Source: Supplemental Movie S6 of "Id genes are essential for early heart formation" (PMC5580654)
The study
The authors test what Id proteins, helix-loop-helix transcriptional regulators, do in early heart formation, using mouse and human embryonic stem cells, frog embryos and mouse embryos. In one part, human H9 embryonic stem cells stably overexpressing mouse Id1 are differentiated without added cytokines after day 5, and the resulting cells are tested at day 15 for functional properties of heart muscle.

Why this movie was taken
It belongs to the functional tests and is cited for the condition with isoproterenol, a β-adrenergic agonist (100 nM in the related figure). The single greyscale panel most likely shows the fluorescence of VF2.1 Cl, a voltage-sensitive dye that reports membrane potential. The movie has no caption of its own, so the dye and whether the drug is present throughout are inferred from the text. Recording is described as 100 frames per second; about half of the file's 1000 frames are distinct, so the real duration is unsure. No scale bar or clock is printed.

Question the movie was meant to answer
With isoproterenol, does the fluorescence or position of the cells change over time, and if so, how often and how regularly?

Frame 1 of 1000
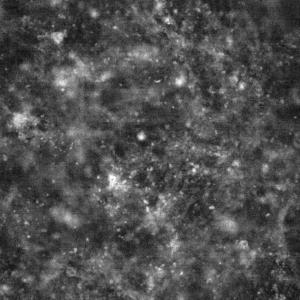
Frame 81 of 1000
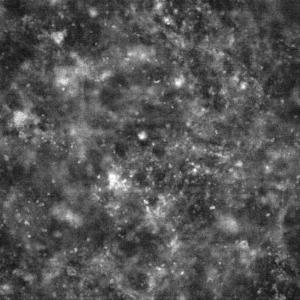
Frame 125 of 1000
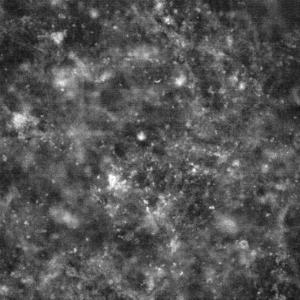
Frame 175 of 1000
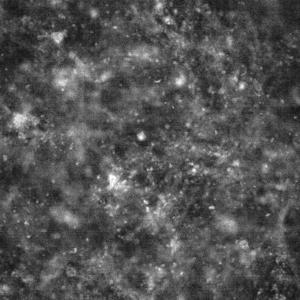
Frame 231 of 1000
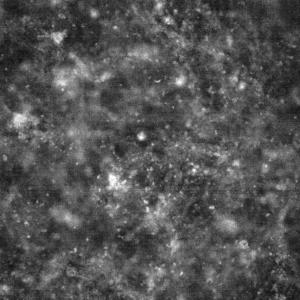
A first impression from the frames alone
Beat interval and flash width differ from Movie S5 by nearly the same factor, so a time-base difference could mimic the drug effect. From the earlier measurements: S5 has about 75 file frames per beat and flashes about 10 frames wide. This movie has about 57 and 7.5. The ratios are about 0.76 and 0.75. Known: when heart cells speed up, action potentials usually shorten less than the interval, because diastole takes most of the change. Inside this movie, the beat near 242 (after about 60 frames) and the one near 758 (after 52-53) had similar time courses, so the interval can vary here without obvious scaling of the twitch. Inference: near-uniform scaling is what a different playback rate, duplicate-frame pattern or temperature would produce. A real isoproterenol effect that also shortens the action potential remains possible. The apparent speeding should not be read as drug action until this is settled.

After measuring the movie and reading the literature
Faster beating probably is not a clock error
In the one isoproterenol movie the beat interval and the width of each electrical flash are both about a quarter shorter than in the one control movie, and the paper's own traces show the same beat spacings on a shared time axis, so a playback mismatch is unlikely; whether the drug, temperature or a different culture area caused the change is untested in these two movies.

What could not be tested comes first. There are no hardware timestamps, only odd frames of the two movies were decoded so duplicates could not be counted, the fields differ, and no recording temperature was found. There is one drug movie and one control movie.

The first reader saw that cells filmed with isoproterenol beat faster than the control and that each flash is narrower by almost the same factor, as a clock error would produce. The measurements hold: interval 74.6 to 56.9 frames (ratio 0.763; 12 and 16 intervals), half-width 10.3 to 7.5 (0.729). In 25 local blocks per movie, repolarisation from APD30 onward scales by 0.69-0.77, with earlier levels at 0.82-0.90. So waveform shape does not dispose of the clock idea. The field mean (APD90 0.83, decay 0.97) and contraction (time to peak unchanged) scale differently, but wave blur, different fields and brightness change weaken them.

The stronger evidence is in the paper. Figures 3I and 3J share a five-second axis. All 6 intervals in 3I fit the opening beats of S5, and all 7 in 3J fit beats 2 to 9 of S6, at 2.183 and 2.185 figure pixels per file frame. A clock error of the required size would have changed this by about a quarter. Allowing 3 pixels of reading error, the two scales agree within about 2%; allowing any stretch of either movie, within 5%. Five seconds corresponds to about 500 frames, as 100 Hz requires. The movies then run at 80 and 105 beats per minute, near the replicated bars of Figure 3K, about 84 and 102.

Several results count against me. The 3I match is not unique: a stretch of S6 correlates 0.96 with it at another scale. Peaks were read by eye and not blind. Peak heights support the match for 3J but not significantly for 3I. The movie pair shows a larger change than the group mean. Figure 3H may not fit 100 Hz if it comes from S4. A wrong acquisition rate carried into both movie and figure would also escape.

So the playback explanation is unlikely (about 5%). Seen: faster beats and narrower flashes in one pair. Untested: the cause. The group result in Figure 3K makes isoproterenol likely for rate, but temperature or culture differences are not excluded, and nothing here shows why the action potential is shorter. Faster beating is the paper's own result; the nearest paper opened, PMC5641590, reports chronotropy and APD75 dose-response to isoproterenol with the same dye at 100 Hz. Nothing biological is left as new.

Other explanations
Different export/playback rate or duplicate pattern: 5%. For: local near-0.75 scaling. Against: equal px per frame in 3I and 3J. 
Different true acquisition rate carried into both movie and figure: about 5%. For: no timestamps; Fig 3H would need about 13 ms per frame if it comes from the last beats of S4, so time bases in this figure may not all agree. Against: replicated Fig 3K; contraction time-to-peak equal, weak. 
Temperature or field/culture difference as main cause: about 20%. For: fields differ; no recording temperature in the Methods passages read; warming speeds rate and repolarisation together (established knowledge). Against: group comparison with vehicle. Not excluded. 
Action potential shortening due only to faster rate: cannot tell. Within S6 width does not follow interval, but over only 52-62 frames and beat to beat, not steady state. 
Wave or motion blur of width: adds to the field mean but local blocks still shorten.

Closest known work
Nearest: PMC5641590 (McKeithan et al. 2017, passages opened): VF2.1.Cl at 100 Hz, isoproterenol gives positive chronotropy and an APD75 dose-response (n=3 wells per dose; EC50 18 nM); shares an author with the source paper. Differs: iPSC cardiomyocytes, 37 C handling stated. I did not view its figure, so the direction of its APD75 effect is unchecked. 
PMC4690607 (passages opened): 100 nM isoproterenol, voltage dye, hiPSC cardiomyocytes at 37 C; peak width, upslope and downslope differ between conditions, peak-width effect smaller than with propranolol. 
PMC5603700 (passages opened): isoprenaline raises beating frequency on multielectrode arrays. 
What is left as new: nothing biological; only that the figure traces can be tied to the movies, which answers a technical doubt.

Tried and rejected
Duplicates: no identical successive decoded frames, but odd/even pairs not testable. Lamp or mains interference as a camera clock: only heartbeat harmonics. First-frame dimming: similar in all movies, not diagnostic. Registering S5 to S6: no match. Upstroke as a clock: sampling-limited. Withdrawn from my first draft: (a) precision of 0.2%, which ignored reading error; now about 2-5%. (b) Greater interval variability (CV 1.7 vs 4.3%; Levene p 0.024) and deeper diastolic ramp (0.003 vs 0.044 of amplitude, 12 and 17 beats) as evidence against a clock error: they are real differences between two fields but can coexist with a clock error, and the local after-dip ratio (1.7, CI 0.9-3.7) is not significant. (c) A second reading as independent: it was not blind.

